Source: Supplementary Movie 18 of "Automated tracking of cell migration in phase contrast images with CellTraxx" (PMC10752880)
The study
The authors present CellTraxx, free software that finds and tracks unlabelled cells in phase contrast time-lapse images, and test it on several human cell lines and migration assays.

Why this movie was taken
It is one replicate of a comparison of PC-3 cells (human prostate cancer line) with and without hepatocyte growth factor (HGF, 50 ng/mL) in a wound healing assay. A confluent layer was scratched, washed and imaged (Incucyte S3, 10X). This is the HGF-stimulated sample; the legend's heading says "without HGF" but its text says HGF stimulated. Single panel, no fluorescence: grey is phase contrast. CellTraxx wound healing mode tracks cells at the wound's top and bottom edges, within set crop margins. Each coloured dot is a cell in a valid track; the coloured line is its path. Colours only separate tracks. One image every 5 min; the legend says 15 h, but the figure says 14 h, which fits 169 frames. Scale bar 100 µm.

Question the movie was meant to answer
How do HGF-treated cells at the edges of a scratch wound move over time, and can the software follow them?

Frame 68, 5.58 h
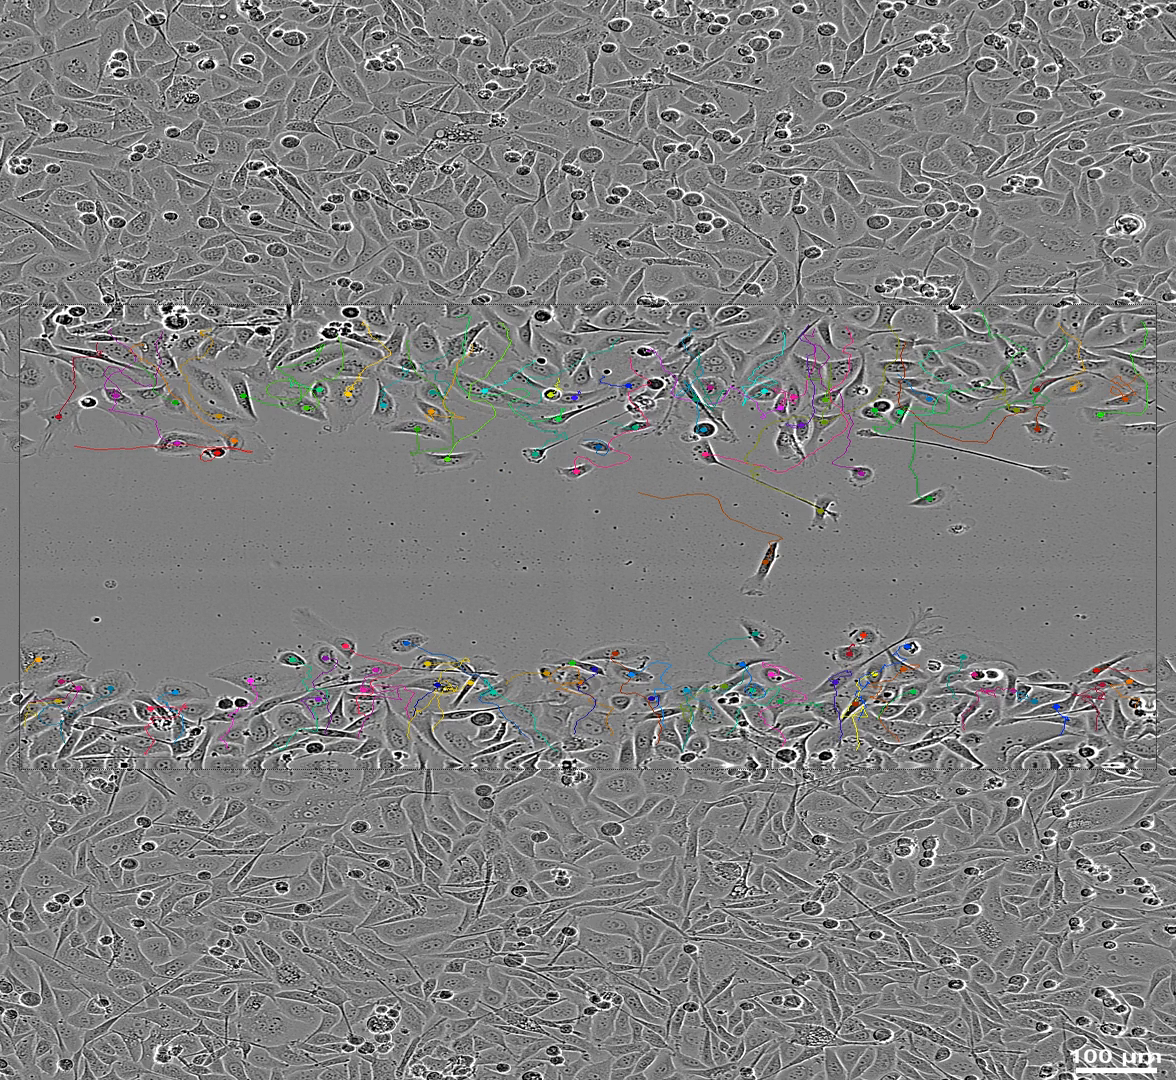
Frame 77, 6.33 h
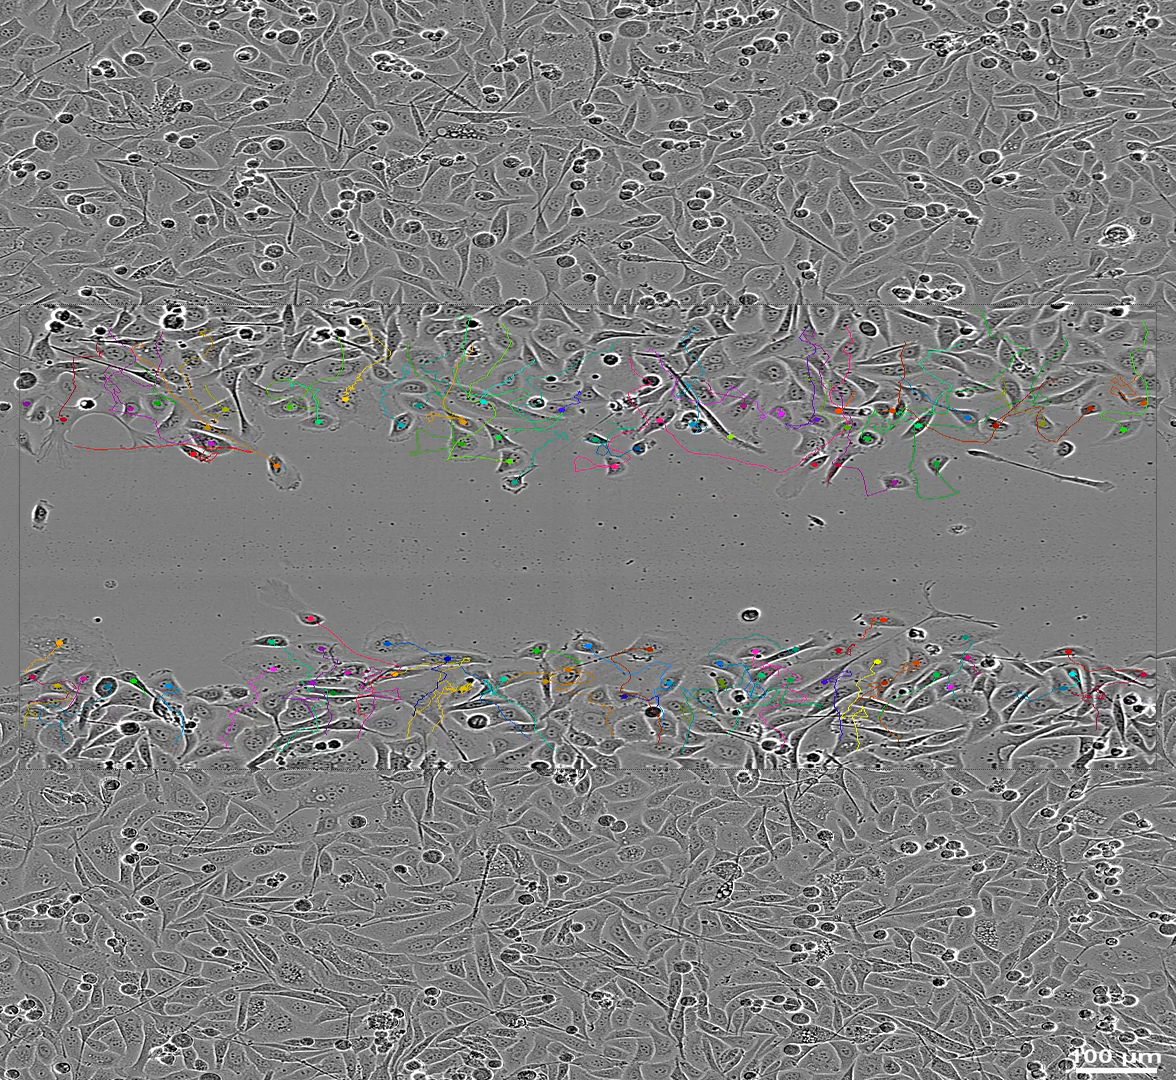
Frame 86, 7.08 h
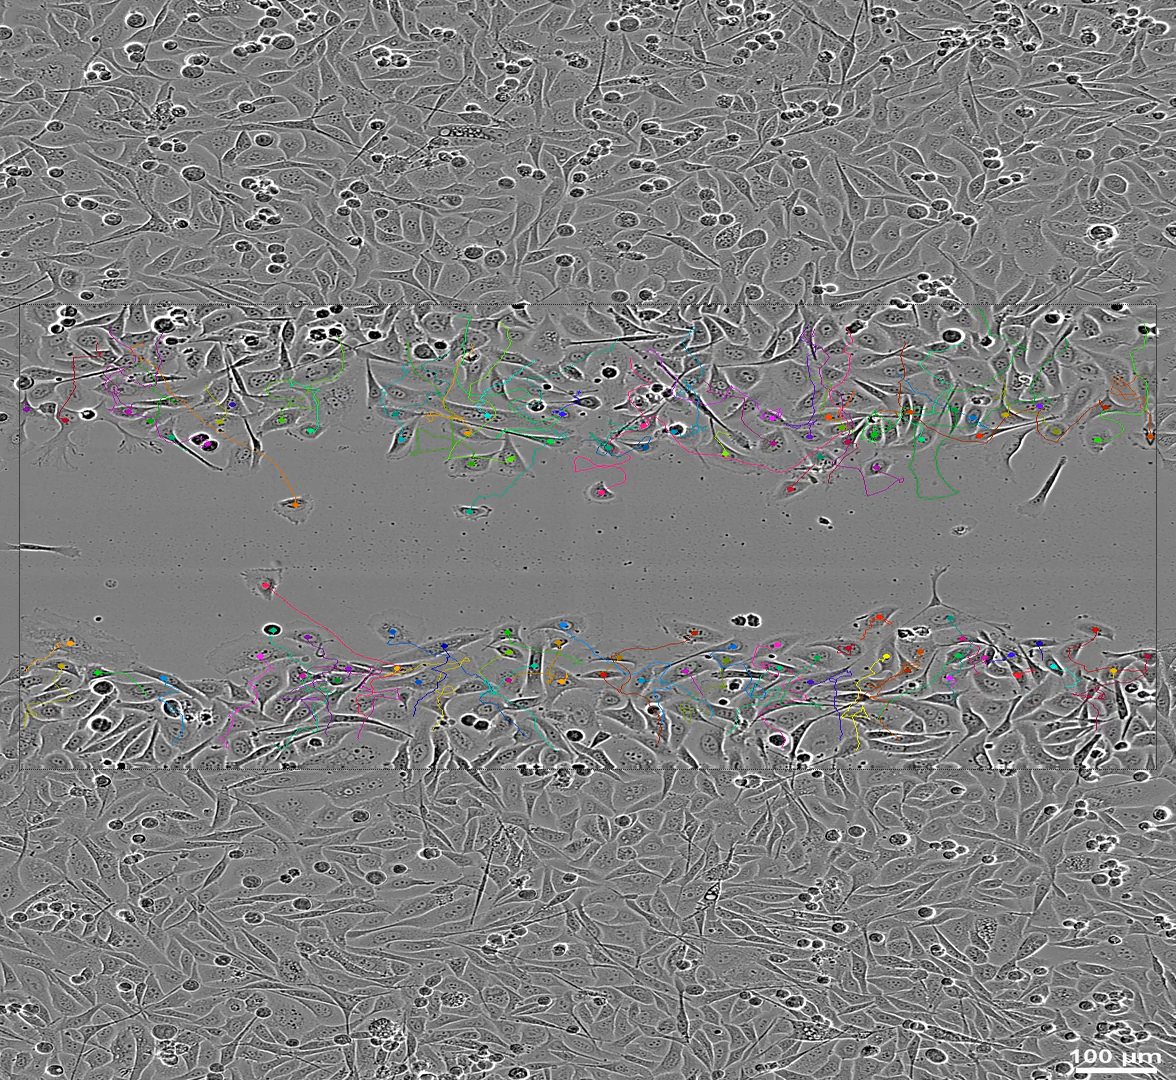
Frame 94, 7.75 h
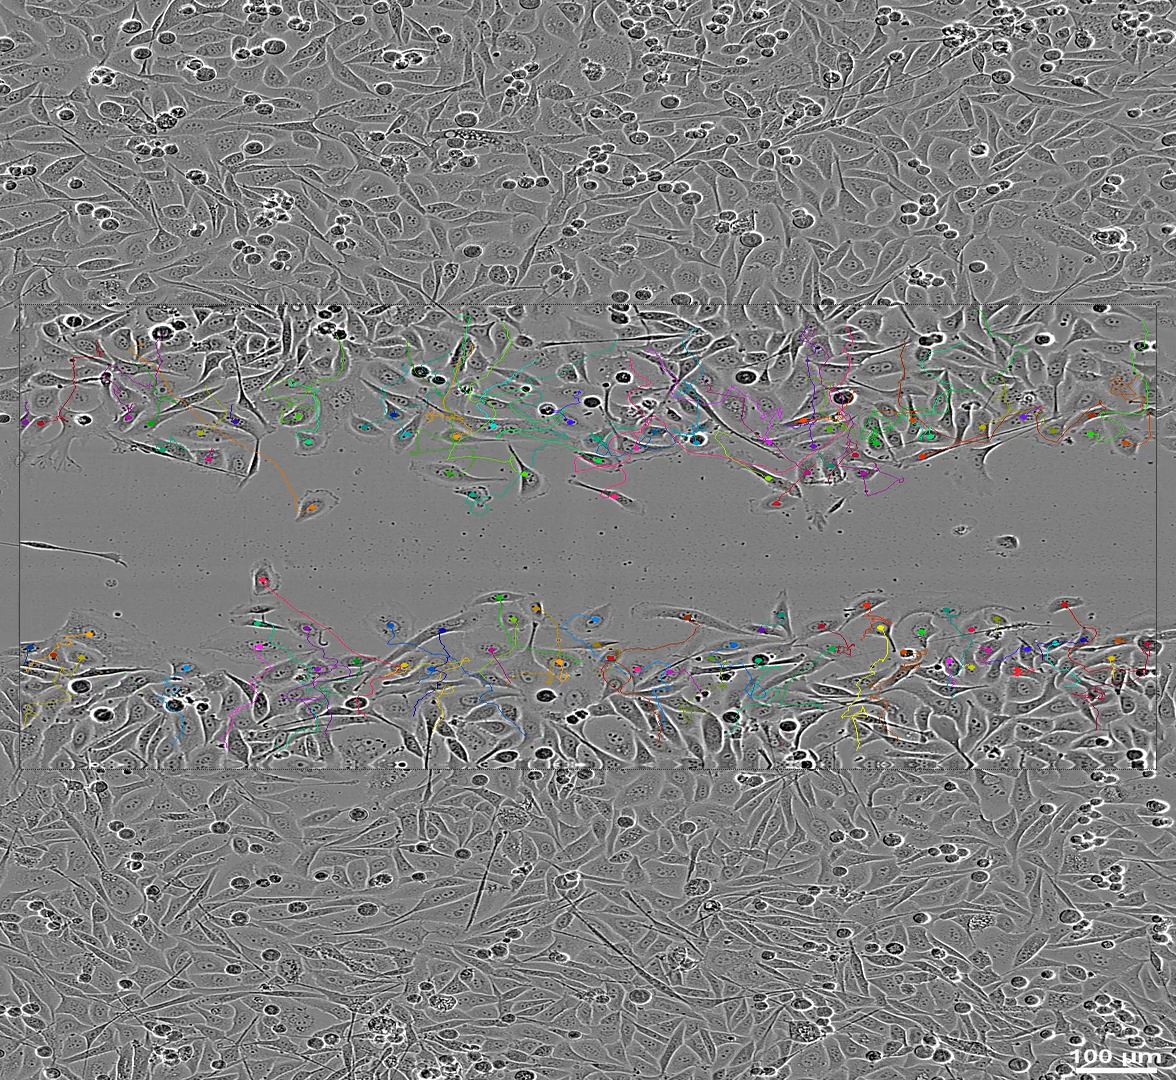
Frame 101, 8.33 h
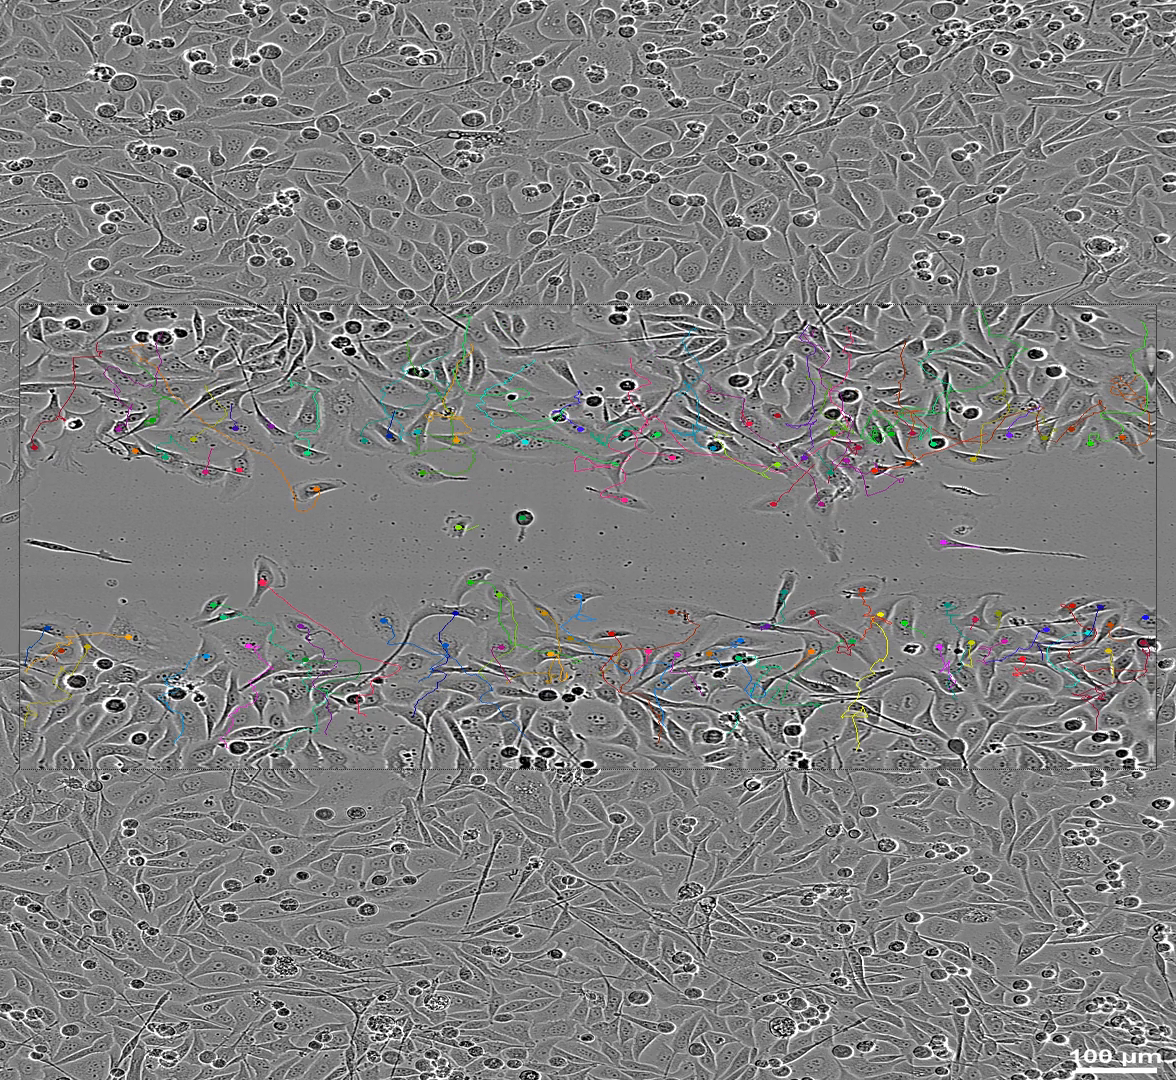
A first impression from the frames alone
Torn-off cell fragment persists, changes shape and appears to drift back toward the front. Frames: after the link is lost (about 6 h), a small dark piece remains on open substrate. A similar small object is visible at 6.33, 6.75, 7.08-7.17, 7.58 and 7.75 h, becoming more spindle-like and shifting roughly 20-30 µm obliquely toward the upper front, where it lies beside a ruffled protrusion. The notes only record a shrinking piece. Established: nucleus-free fragments of some cells can polarise and crawl. Inference: this may be a living, motile cytoplast rather than passive debris, possibly later contacted or taken up by the advancing cell.

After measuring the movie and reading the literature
Torn-off cell piece stays active after snapping free
In one event, a crawling cancer cell turned away from a neighbour and the stuck tip of its stretched arm snapped off; this piece, probably without a nucleus, kept changing shape and putting out thin processes for over an hour before neighbouring cells touched it.

What cannot be tested comes first: no nuclear, actin or membrane label exists, this is one event, and movement of loose particles beside the fragment counts against proof of crawling.

The object itself is real, and it is one object, found in 27 of 27 frames from 74 to 100. In an HGF-treated PC-3 wound, a cell crossed a neighbour at the upper front. Its body then moved away up-left while its former tip stayed stuck. The link stretched to a thread and was lost at about 6.1 h, leaving a dark body of mostly 56-90 um2 on open substrate.

It did not drift steadily back. It first slid 22 um along its shortening thread, which recoil explains. It then went about 16 um down-right while extending a thin process on that side, withdrew it, slipped back about 5 um and rounded up. At frames 89-90 a second process appeared toward the upper right, a few pixels from the neighbours' ruffles. After contact at about frame 91 it stretched to about 30 um; between frames 88 and 95 it moved 24 um up-right. By about frame 104 it was lost in a granular cluster.

Repeated extension and withdrawal of processes on different sides is hard to get from dead debris, so a living, probably nucleus-free fragment is likely (about 0.75). Self-propelled crawling is not shown (about 0.25). The first leg is recoil and the last may be pulling. In the middle leg an adjacent loose particle moved with the fragment, and a second shifted about 11 um at the same time. Fixed specks stayed still, but they cannot report local flow. The fragment may instead have dragged or pushed the near particle. In untreated Movie 17 a loose object also travelled and ended at a lamella.

An automated search recovered this event. It gave no hit in Movie 13, and the hits viewed in Movies 16 and 17 (6 of 16) were debris or attached tails. The count is incomplete, and no link to HGF can be drawn.

I found nothing about fragments in the source passages, Fig. 8 or the supplement text searched. The kind of event is known: blebbisomes form when a retracting cell leaves an attached part on a membrane thread that is then cut; they lack a nucleus, often exceed 50 um2 and move independently. Tail-release failure with fragmentation is also known. What is left as new is one well-resolved case in PC-3, preceded by a cell-cell encounter and followed by contact with neighbours. Nuclear, membrane and actin labels at 30 s intervals would decide the rest.

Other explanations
1. Passive elastic remnant. For: frames 74-78 run straight along the shortening thread. Against: later reversal and new processes. Whole story about 0.1; first phase very likely.
2. Loose debris moved by local flow or cells. For: one adjacent loose particle co-moves in 74-85 and a second shifts in 83-85; a loose object in untreated Movie 17 also travels and ends at a lamella. Against: origin in a cell process, adherent specks still (these cannot report flow), the second particle still in 74-80, thin processes extend and withdraw. Co-movement could also mean the fragment pushed or dragged the particle. Whole story about 0.08; contributor to displacement about 0.4.
3. Pulled by neighbours. For: frames 91-100 coincide with contact along the process axis. Against: a process is visible at 89-90; but the gap to the ruffles is then only a few pixels and unseen filopodia cannot be excluded. Late phase about 0.65.
4. Small nucleated cell or apoptotic body. For: dark, compact. Against: arises from a process tip while the parent body is elsewhere. About 0.07.
5. Different objects over time: rejected (27 of 27 frames).
6. Uptake by a neighbour: cannot tell from overlap or adhesion; it is lost in a granular cluster at about 100-104.

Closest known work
PMC11906356 (opened, passages), nearest: blebbisomes, nucleus-free bodies averaging 10 um and up to 20, commonly over 50 um2, released by normal and cancer cells in a single retraction event that leaves an attached part on a nanotube which is then severed; they move independently and have actin protrusions. SAME: stretched link, severing, size, shape activity. DIFFERENT: PC-3 with HGF in a scratch wound; release after a cell-cell encounter; spindle with thin processes, blebbing not resolved; contact and loss into a cluster about 2 h later; no labels. Left as new: only that setting and sequence, in one event.
PMC7842913 (opened, passages): failed rear release, dragged tails and cell fragmentation caused by a bacterial effector in HeLa; no effector here.
PMC5206284 (not opened; abstract): model of fragments switching between still and moving.
PMC12341899 (not opened; abstract opening): locomotion of enucleated cells.
PMC11473597 (not opened): migrasomes; 0.5-3 um according to a check, smaller than this object.

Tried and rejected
Different objects: rejected. Stage drift: up to about 1 px. Displacement as proof of crawling: abandoned because adjacent loose particles moved too. Uniform flow is not supported, but local flow acting on loose objects is not excluded. First tracking script printed nothing, rerun as a check. Viewed candidates in Movies 16 and 17 rejected as debris or attached tails; 10 hits were not viewed. In vivo tumour-cytoplast work searched for, not retrieved.

